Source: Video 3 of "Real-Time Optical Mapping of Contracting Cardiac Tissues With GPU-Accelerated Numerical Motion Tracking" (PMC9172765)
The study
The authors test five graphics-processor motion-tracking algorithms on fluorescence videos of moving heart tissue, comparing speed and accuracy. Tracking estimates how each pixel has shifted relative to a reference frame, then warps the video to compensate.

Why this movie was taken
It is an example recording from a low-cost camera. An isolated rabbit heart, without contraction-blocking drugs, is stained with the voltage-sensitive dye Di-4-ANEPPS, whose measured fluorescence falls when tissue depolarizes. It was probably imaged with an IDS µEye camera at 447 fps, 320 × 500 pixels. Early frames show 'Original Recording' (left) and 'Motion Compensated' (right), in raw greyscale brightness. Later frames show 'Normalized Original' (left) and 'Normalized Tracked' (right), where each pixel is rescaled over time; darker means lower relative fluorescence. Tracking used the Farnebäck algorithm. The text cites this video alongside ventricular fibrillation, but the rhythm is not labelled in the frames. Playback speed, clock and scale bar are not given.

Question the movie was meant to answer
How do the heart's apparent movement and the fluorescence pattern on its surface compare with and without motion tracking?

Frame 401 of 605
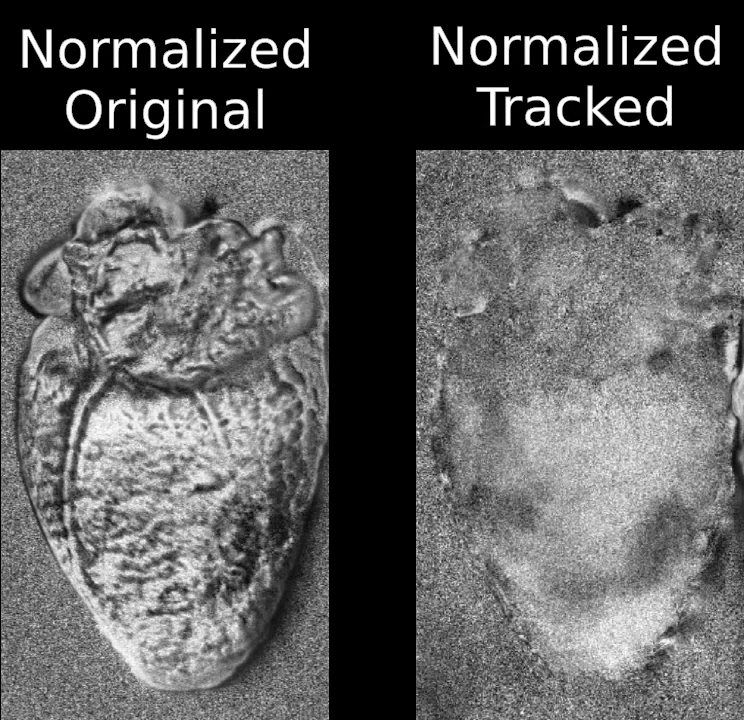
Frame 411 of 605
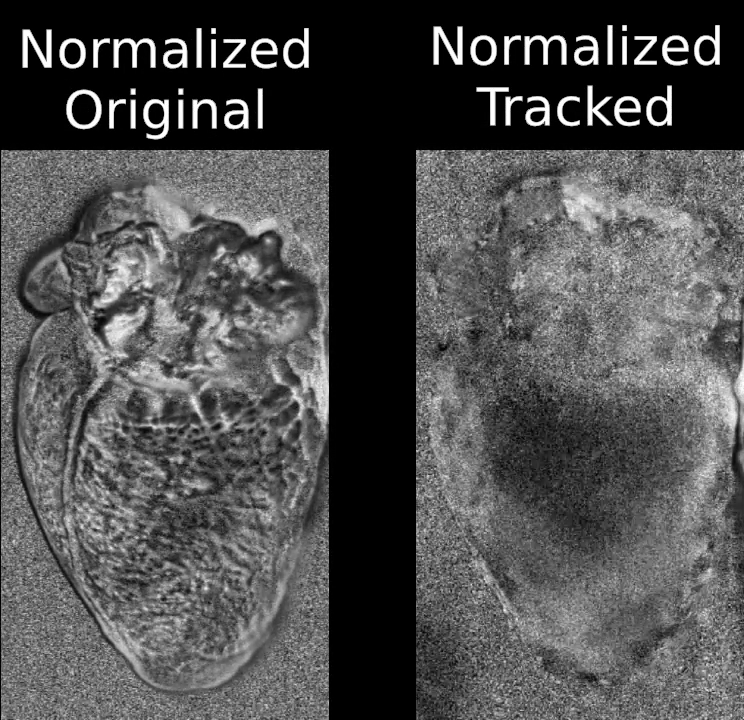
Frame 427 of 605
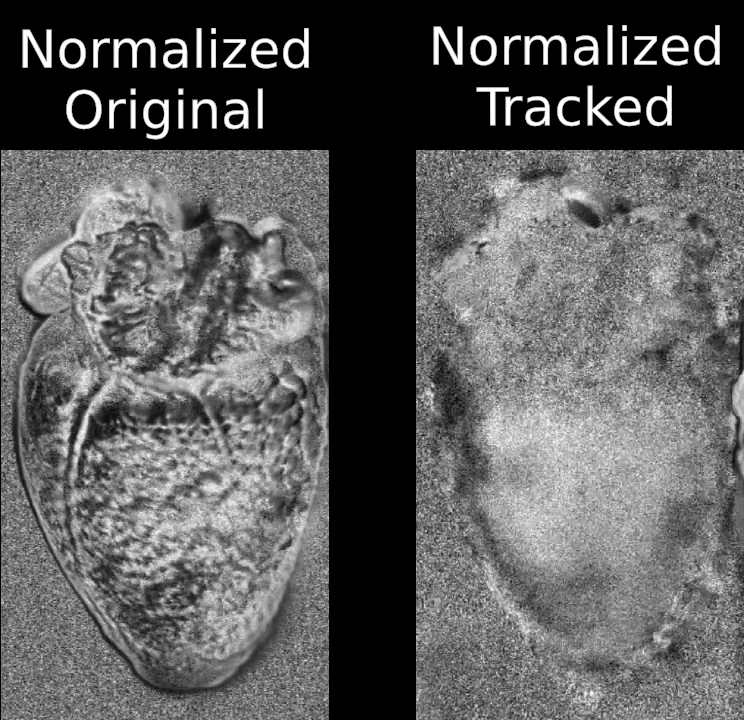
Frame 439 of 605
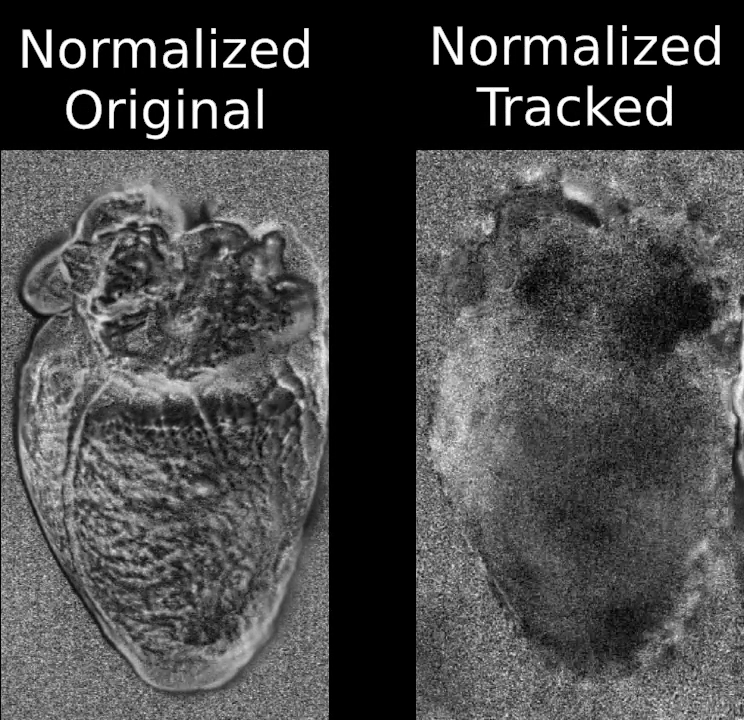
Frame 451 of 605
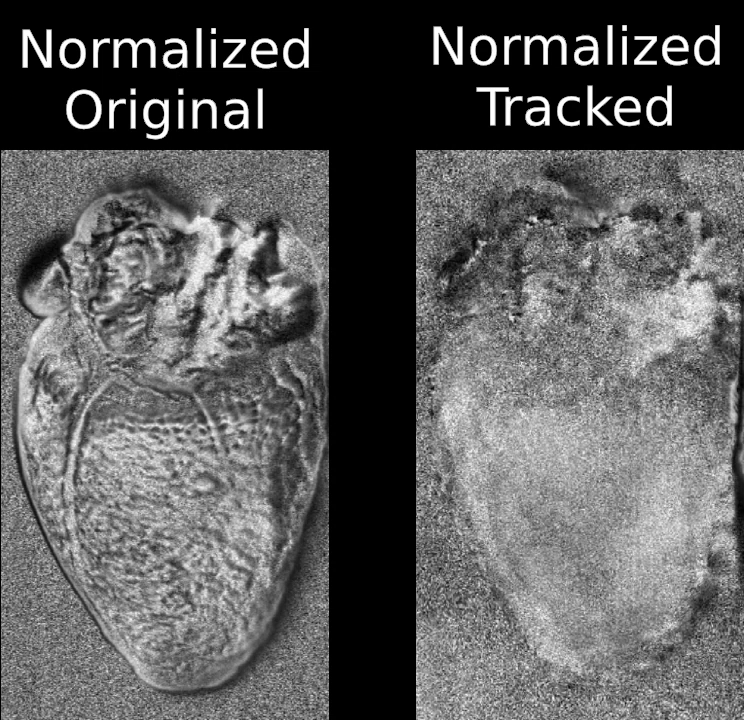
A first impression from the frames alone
The opposite lower wall may run slower than the centre and slip by about one whole cycle. Frames and notes: the opposite lower patch leads the central wall near 346 and 401 and is roughly simultaneous at 432. It follows at 463-466 and is clearly late at 501 (centre dark at 493) and 527 (centre dark at 518). By 569 it is so late that it is still dark as the next central wave begins. At 587 it is dark before the central firing near 599. My approximate reading from sampled frames gives a patch interval near 30 frames against about 27 for the centre, so the patch fires roughly one time fewer. Inference: the surface may hold two domains at slightly different rates, or one source that drifts until the order of activation inverts. Either would link the changing routes in the notes (two-wave merger, then curling, then climbing from below) as stages of one phase drift instead of unrelated changes. Optical mapping of fibrillation in other hearts has described frequency domains; a steady slip within 0.6 s is not mentioned in the background.

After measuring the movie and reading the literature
Lower wall slips nearly one beat, then re-entry
In this fibrillating rabbit heart, a lower patch of the ventricle goes from firing slightly ahead of the upper wall to almost one beat behind over ten beats, ending with a rotating wave on the border between them; similar slips between sites are just as common in another fibrillation movie.

First, what went against a large claim. Near-one-cycle, near-monotone slips are common in fibrillation: 166 of 1830 site pairs in this movie and 413 of 3403 in the other fibrillation movie, against 0 of 595 in a regularly beating heart. Only 335 of 958 slower pixels show the slip against the chosen upper site. The cause cannot be tested from one surface of one heart.

The observation itself is real. The upper wall site fires 11 times and the lower right site 10 times in frames 305-605; mean intervals are 27.5 and 30.1 frames. The lower site's lag goes from 6 frames early to 19 late, 0.92 of a cycle, with 8 of 9 steps upward. At the end it fires 8 frames before the next upper beat. Raw, normalised and untracked versions of the recording agree within about three frames, so display scaling and tracking are not the source.

The first reader's interpretation holds in part. Two neighbouring regions do have different counts and dominant frequencies, with a sharp diagonal border. But the drift is not steady: the lower site is nearly locked for its first four or five beats, then slows while the upper site keeps its pace. And the inversion is not passive. Lag maps show the lower wall first starting at its own early site, then one smooth shared beat, then a sharp line with the latest tissue just below it, and finally the lower wall leading. Fronts along the line joining the sites are unbroken until about frame 490 and dislocated afterwards. A phase singularity lies within 25 pixels of the border in 24 of 28 decoded frames from 551, and phase winds consistently around it in long stretches. This sequence is seen.

That growing delay produced the rotor is not shown. Singularities also touched the border earlier, in 5 of 19 frames before 343 and 13 of 88 in 343-518. A drifting or deeper source remains possible. Other parts of the surface have irregular counts of their own.

The source paper uses the movie to demonstrate tracking. Its text by keyword, Figures 3, 5, 11 and 13, and a keyword search of the supplement give no lag or count for this heart. The nearest paper opened, from contracting rabbit hearts, already reports fibrillation near 15 Hz, uneven frequency maps and phase singularities. What is left is a clear beat-by-beat example of a known kind of event, from one recording of about 0.7 s if frames are 447 per second.

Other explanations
1. Chance wandering of phase, normal for fibrillation. For: 413 of 3403 pairs in Video 2 and 166 of 1830 here slip in the same way. Against only in part: A and D lie in coherent regions. It is compatible with the best explanation and removes any claim of rarity. As a full account without organised block: about 0.10.
2. Two independent steady sources at different rates (about 16.3 and 14.8 Hz if one movie frame is one 447-fps frame). Against: flat lag for the first 4-5 beats; the late D beats arrive from the apex side. About 0.05.
3. One drifting or off-surface source. For: short-lived singularities near the border at several earlier times, including about (266-278, 354) at 405-415. Against: none persists there during 343-484 (8 of 71 frames). About 0.08; not excluded.
4. Motion or display artefact. Against: same times in raw, tracked and untracked panels; 0 of 595 such pairs in a moving regular heart. The displacement test is weak: correlation at D at most about 0.3, with a probable registration failure; A reaches about 0.6. About 0.02.

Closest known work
Nearest: PMC7264405 (passages opened): contracting rabbit hearts, VF 15±4 Hz, spatially heterogeneous dominant-frequency maps, tracked phase singularities. Same: preparation type, rate, coexisting rates and singularities. Left as new: only the beat-by-beat lag sequence between two regions and its ending in a border rotor, in one recording.
PMC4935945 (passages opened; simulation): Wenckebach-type 2:1 block of fast waves entering a region, growing and affecting spirals. Differs: model, 2:1, not a one-beat slip.
PMC7983010 (passages opened; rat VF): frequency-area and rotational-activity indices; no lag sequence in passages read.
PMC6536150 (passages opened; rabbit VF simulation): filaments; nothing on slip in passages read.
PMC6215772 (passages opened): methods review, only reference-list hits.
From memory, unchecked: frequency domains with intermittent Wenckebach-like block at borders are a classic description of VF.

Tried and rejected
- Display scaling or splice: raw and normalised halves give the same times.
- Slip as a property of the whole lower wall: 335 of 958 count-10 pixels.
- Slip as unusual: rejected, at least as common in Video 2.
- My earlier statement that no singularity lay near the border at 343-519: true only within 44 px of one point; wider test finds 13 of 88 frames.
- Steady linear drift: flat first beats.
- Two domains for the whole surface: lower-left, apex and left-of-vessel sites have irregular counts.
- Video 1 as control: failed.

